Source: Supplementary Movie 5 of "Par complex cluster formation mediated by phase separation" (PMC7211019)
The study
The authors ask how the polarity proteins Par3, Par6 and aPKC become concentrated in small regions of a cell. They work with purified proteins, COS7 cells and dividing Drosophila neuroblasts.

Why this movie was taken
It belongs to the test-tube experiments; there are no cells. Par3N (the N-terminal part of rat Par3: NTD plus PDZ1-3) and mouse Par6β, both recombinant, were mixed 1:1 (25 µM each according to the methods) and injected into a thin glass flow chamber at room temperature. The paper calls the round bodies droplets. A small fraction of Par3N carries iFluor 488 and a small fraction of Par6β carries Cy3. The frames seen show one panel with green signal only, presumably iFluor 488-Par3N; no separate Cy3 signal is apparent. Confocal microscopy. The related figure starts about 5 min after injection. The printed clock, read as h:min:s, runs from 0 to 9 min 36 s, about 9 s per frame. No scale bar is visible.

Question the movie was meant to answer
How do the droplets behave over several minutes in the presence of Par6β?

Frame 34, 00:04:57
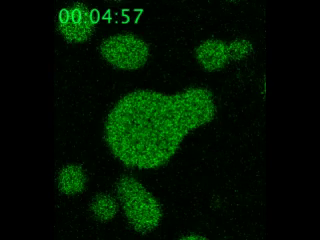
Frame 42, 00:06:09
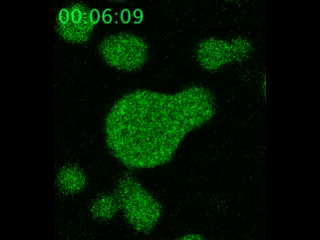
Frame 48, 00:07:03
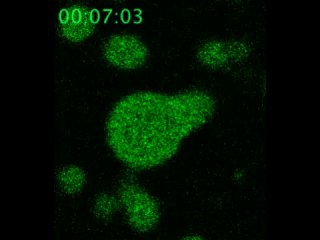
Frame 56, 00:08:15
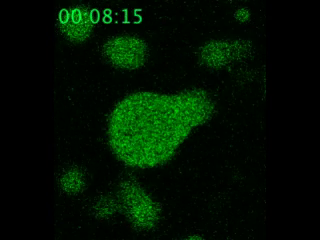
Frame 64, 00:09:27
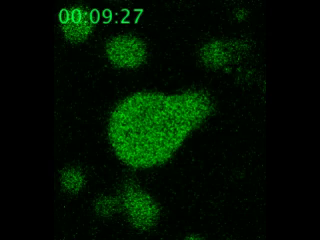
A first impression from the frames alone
Two merged bodies of very different size stop relaxing at about the same time, both short of round. Seen: after about 5:00 the large body's neck stays about constant and the oval stays near a length-to-width ratio of 1.3. Known: surface tension should keep driving a simple liquid toward round, and the smaller body should get there sooner. Inference: a yield stress from network ageing, or contact-line pinning on glass, could stop both. The large neck had nearly reached its small lobe's width, and changing focus hides late flow, so the coincidence may be partly accidental.

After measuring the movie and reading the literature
Merged droplets slow at different times, still unround
In this one field a small merged protein droplet slows sharply after about two minutes and a large one only after about four to five, both still not round, and because the imaged slice changes afterwards the movie cannot show whether either truly stops; the paper already reports that these droplets become gel-like.

Two things come first. The decisive tests, three-dimensional volumes and a view of the glass contact, cannot be run on this movie. And there is one large body and one oval, so nothing here extends beyond this field.

Both bodies end unround (2 of 2; aspect ratios 1.50 and 1.28). They did not slow together. The oval lost most of its elongation and slowed at about 1.5 to 2.7 minutes; the large teardrop slowed at about 3.75 to 5.25 minutes. The large body's neck had looked constant since three to four minutes only because it had opened to the small lobe's width.

The reader was partly right. In the last stretch with a steady section, 5:00 to 6:09, the large body is flat within error and sits slightly above the extrapolation of its earlier course. The oval is flat too, though its error is too large to separate a stop from slow flow. Over a somewhat longer window, from 4:21, the large body still falls. After six minutes its aspect ratio falls again, but the tip of its small lobe blurs from 7.5 to 12.5 pixels while the opposite edge stays sharp. Freezing the outline and eroding it shows that about 5 pixels lost from the lobe would mimic the fall, and the tip moved about 4.5. I therefore do not claim continued flow. A third pair was still shortening after five minutes, which argues against a field-wide stop, but it too was leaving the section.

Cause is untested. Gelling, slow flow and sticking to glass all fit. The methods describe a glass chamber and mention no passivation in that passage.

Of five other movies opened, none shows a shared stop, and only Movie 4 could be measured. There 2 of 2 Par3N-only pairs were unround at the end, in 199 seconds, with a changing section. Movies 1, 6, 7 and 8 do not test the point.

The biology is in the source paper. It says the droplets become gel-like and rarely fuse after 20 minutes. Supplementary Fig. 2b shows a teardrop persisting from 20 to 28 minutes, and also a pair nearly round within 180 seconds, so arrest is not general. Fig. 3f shows this pair for only two minutes. Authors told a reviewer that some pairs merge fully, aspect ratio 1.06. Aspherical arrest when strengthening outpaces fusion is modelled in PMC8924231. Mixed arrested and liquid condensates are reported in PMC9156751.

What remains new is the pair of shape curves. They show different slowing times and leave open whether either body truly stops.

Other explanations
(a) Yield stress holds both from about 5 min (about 15 %): for, 2 of 2 flat within error in frames 34-42 and the paper's gel statement; against, the oval's main slowing came 2-3 min earlier, which one age-set gel point does not predict without more assumptions. No rheology or FRAP on these bodies.
(b) Glass pinning contributes (about 20 %): the methods passage gives glass slide, coverslip and tape and mentions no passivation; the footprint is not imaged, untested. The oval's right end retracts 24.8 to 17.8 px, of which about 2 px is field drift (isolated droplets moved about 2 px left).
(c) Focus or section change produces most of the fall after 6 min (about 50 %): tip blur and area losses for; uniform erosion would instead raise AR (large 1.60, oval 1.35-1.43), against the simplest form.
(d) Plain Newtonian liquid: a time set by size alone fails to give the oval's fitted plateau of 1.32, and early time constants, 1.1 min for the oval and 17-21 min (poorly constrained, asymptote at its bound) for the large body, differ more than the size ratio of about 2.2; unequal lobes and unknown fusion ages weaken this test.

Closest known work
Nearest: PMC7211019 (source, opened): same proteins, persistent teardrop, gel-like over time; differs in giving no shape kinetics. PMC8924231 (opened, passages): simulated aspherical arrested condensates when strengthening outruns fusion; no Par proteins. PMC9156751 (opened, passages): arrested and liquid condensates within one sample, AR-based fusion; other protein. PMC8514506 (opened, passages): fusion time proportional to radius, shear relaxation matters; far faster droplets. PMC11788481 (search abstract only): kinetic arrest of coalescence in simulation. Left as new: only the AR time courses of two bodies in this movie.

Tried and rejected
Neck width as stopping measure: saturates, then vanishes. Exponential plateau of the large body: 1.37-1.43 with late frames, unconstrained without them. My claim that late shortening of the large body is probably flow: withdrawn after the tip-blur test. Frame-41 outlier (AR 1.89, threshold 0.35): mask joined the lower pair, fixed by cropping. Splices: frame differences even, 5.0-6.1. Bleaching: interior brightens 85 to 114, thresholds set relative to it. Bottom pair: AR 2.03 to 1.63 over frames 15-51, still falling after 5 min, which is against a field-wide stop, but its small lobe fades from the section. The 'bottom' edge profile of a check was unusable in the first two rows.

